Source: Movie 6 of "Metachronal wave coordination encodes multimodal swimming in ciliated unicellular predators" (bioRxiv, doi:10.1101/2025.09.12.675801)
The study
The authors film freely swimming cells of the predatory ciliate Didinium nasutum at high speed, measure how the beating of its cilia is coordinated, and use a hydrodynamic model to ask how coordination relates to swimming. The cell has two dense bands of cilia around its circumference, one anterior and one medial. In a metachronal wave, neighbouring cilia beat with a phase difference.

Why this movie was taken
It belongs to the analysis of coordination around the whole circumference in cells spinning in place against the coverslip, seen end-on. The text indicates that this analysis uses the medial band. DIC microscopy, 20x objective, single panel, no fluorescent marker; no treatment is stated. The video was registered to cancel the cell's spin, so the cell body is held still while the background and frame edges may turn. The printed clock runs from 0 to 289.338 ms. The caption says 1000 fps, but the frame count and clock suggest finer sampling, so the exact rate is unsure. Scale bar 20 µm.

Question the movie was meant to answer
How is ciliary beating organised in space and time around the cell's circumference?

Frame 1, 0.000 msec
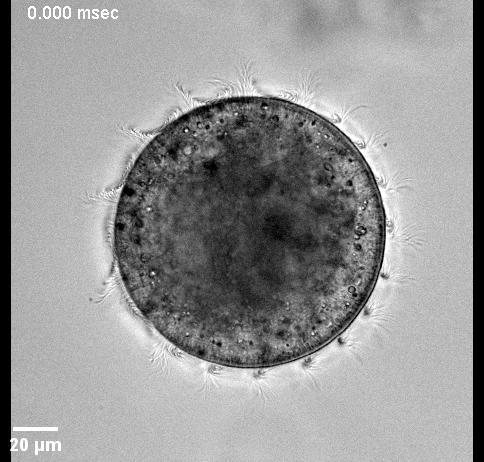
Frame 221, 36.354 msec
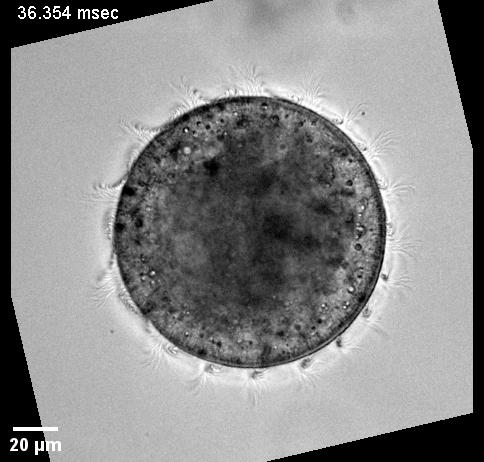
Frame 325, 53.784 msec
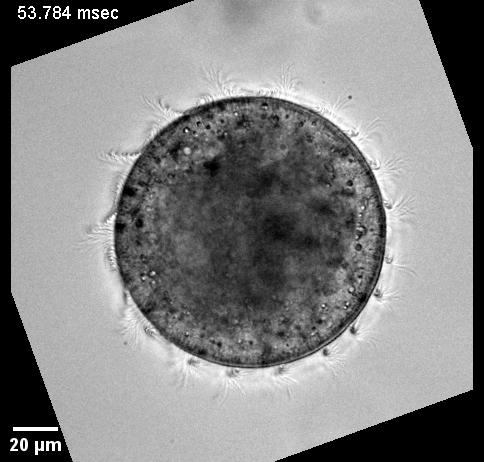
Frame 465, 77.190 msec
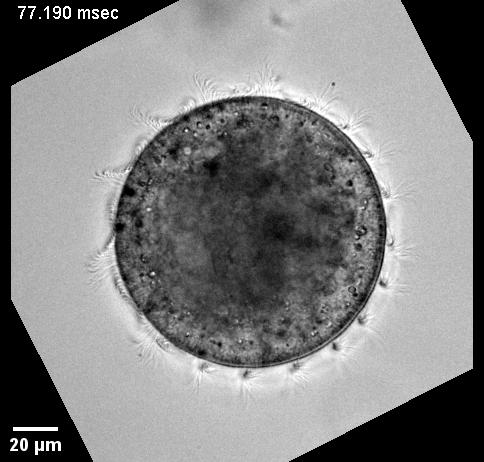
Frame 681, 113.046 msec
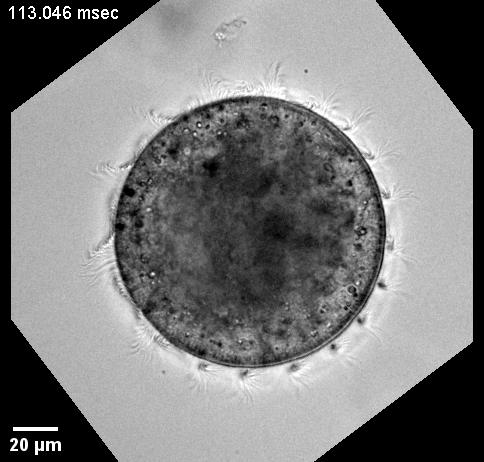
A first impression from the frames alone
One shared beat rhythm, but about twofold different metachronal wavelength on opposite sides of a nearly round cell. Crests on the tight half are about 15-20 µm apart and travel near 0.5 µm/ms. On the opposite half they are 25-40 µm apart and travel near 1.1-1.3 µm/ms. Both reach their neighbours' places together after about 34 ms, most cleanly between frames 901 and 1105. About 17 crests persist and the spacing pattern stays with the body through about 90° of spin. A girdle around a barrel-shaped ciliate would be expected to look similar all round, and the background gives no reason for this asymmetry. My inference is a hidden circumferential polarity in ciliary spacing, beat plane or coupling. A body-fixed tilt that samples the band obliquely remains possible.

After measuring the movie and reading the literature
Ciliary waves are longer on one side
In a spinning Didinium cell all the cilia of the middle band beat at nearly the same rate, but the travelling waves are about 1.7 times longer and faster on one side of the cell than on the other, which is the very effect the authors made this movie to show.

What could not be tested comes first: there is no focal series, no stain of ciliary bases and only a quarter turn of the cell, so the cause of the pattern, and a tilt that turns with the body, stay open.

Didinium swims with two belts of cilia. Here a cell spins in place and its middle belt is seen end-on. The first reader noticed waves closely spaced on one side and widely spaced on the other, though all cilia keep one rhythm.

The pixels bear this out for this one cell. I unwrapped a ring just outside the cell edge and measured beat phase at each angle. The beat is 29.2 Hz, within 28.7-30.4 Hz in all twelve sectors. Seventeen crests circle the cell in nine of nine time windows. They are shared unevenly: 10.6 in the tight half, 6.4 in the other, mean wavelengths 18.3 and 30.4 µm, a 1.66-fold difference. Crests move at about 0.5 µm/ms on the tight side and mostly 0.8-0.9 on the long side; the reader's 1.1-1.3 is reached in one sector of twelve. With a shared frequency, speed and wavelength are one observation.

The pattern belongs to the cell. The field turned 90°, yet the phase profile hardly moved in the body frame (correlation at least 0.987). A tilt or obstacle fixed in the room is out. Foreshortening is out too, since it would give two tight and two long sides. A body-fixed tilt could mimic a one-sided pattern, but needs about 1.6 beat cycles of phase across the band; unlikely, not excluded.

Movie 4, the paper's regular example, shows the same form at about 1.4-fold, again fixed to the body. Movie 7 is uneven but not simply one-sided, with a strong second harmonic. So the clean form holds in two of three cells.

None of this is new. The source paper says that phase difference varies around the band, giving broader wavelengths and faster wavefronts on one side, that this is fixed in the cell's frame, and that 16 spinning cells were scored for it. The caption says wavelength and velocity are larger on the left. Fig. 3D.a shows what appears to be this cell with crests marked and two speeds drawn. My order parameter, 0.85, falls in the paper's range of 0.84-0.99.

The inferred hidden polarity is only partly supported. Something body-fixed is seen; ciliary spacing, beat plane, coupling and frequency bias are not told apart. In a Volvox model a small frequency bias distorts the wave without breaking the lock. What remains beyond the paper is a descriptive detail.

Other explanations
1. Body-fixed tilt sampling the band at different latitudes (about 15%). For: oblique crests read along a tilted slice would give exactly a one-fold phase error, and cilia look different on the two sides (side profiles left, dark end-on tufts right). Against: it needs about 1.6 cycles of phase from edge to edge of the band (twice the 0.80 amplitude; inference). Not excluded.
2. Room-fixed tilt, focus gradient or obstacle (under 3%). Against: the pattern did not move in the body frame through 90° of spin.
3. Foreshortening of a tilted ring (under 2%). Against: it would be two-fold; second harmonic 0.07 against 0.80 cycles; outline round.
4. Intrinsic frequency bias within a locked chain (a mechanism inside the main explanation). In the Volvox rotor model a small bias leaves the chain phase-locked and slightly distorts the wave. The 1-1.5 Hz residual differences between sectors fit slow phase drift or such a bias; untested.
5. Artefact of centre fitting, registration or repeated frames (under 2%): checked; the two inner rings agree (18.4/30.0 and 18.3/30.4 µm).

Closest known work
Nearest: the source preprint 10.1101/2025.09.12.675801 (opened), same movie, same claim, same body-fixed statement. Left as new: only the harmonic form and the Movie 4 ratio.
PMC4528573 (Volvox; passages read): spatial frequency bias and recurrent defects in metachronal waves; also position-dependent coordination, but in a colony, and with defects in place of a stable one-sided wavelength.
PMC7017328 (Stentor; passages read): constant-speed wave in the mature membranellar band; a contrasting case.
PMC8187229 (multi-ciliated swimmer simulations; passages read): imposed metachronal wave and helical swimming; no measured asymmetry.
PMC9940908 (zebrafish epithelia): search result only, not opened.

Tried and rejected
Room-fixed pattern: rejected. Projection of a tilted ring: rejected, second harmonic small. Separate rhythms on the two sides: rejected, 17 crests conserved. One-fold form as a general rule: not upheld, Movie 7 differs. Outer rings beyond 6 px: discarded, winding unreliable. First order-parameter estimate: discarded because its crest numbers (20-42) disagreed with the winding of 17; redone in a check. First half-split used absolute phase steps and overcounted (12.4 + 9.7); redone with signed steps. Early rotation estimates from frame edges failed; replaced by edge orientation. First run on Movies 4 and 7 crashed; repeated. Movie 4 rings disagreed on winding (10 to 17); only the inner rings with winding 14 and few phase jumps were used, and the 0-3 px ring gave 13. Search for circumferential landmarks in Didinium returned nothing relevant.

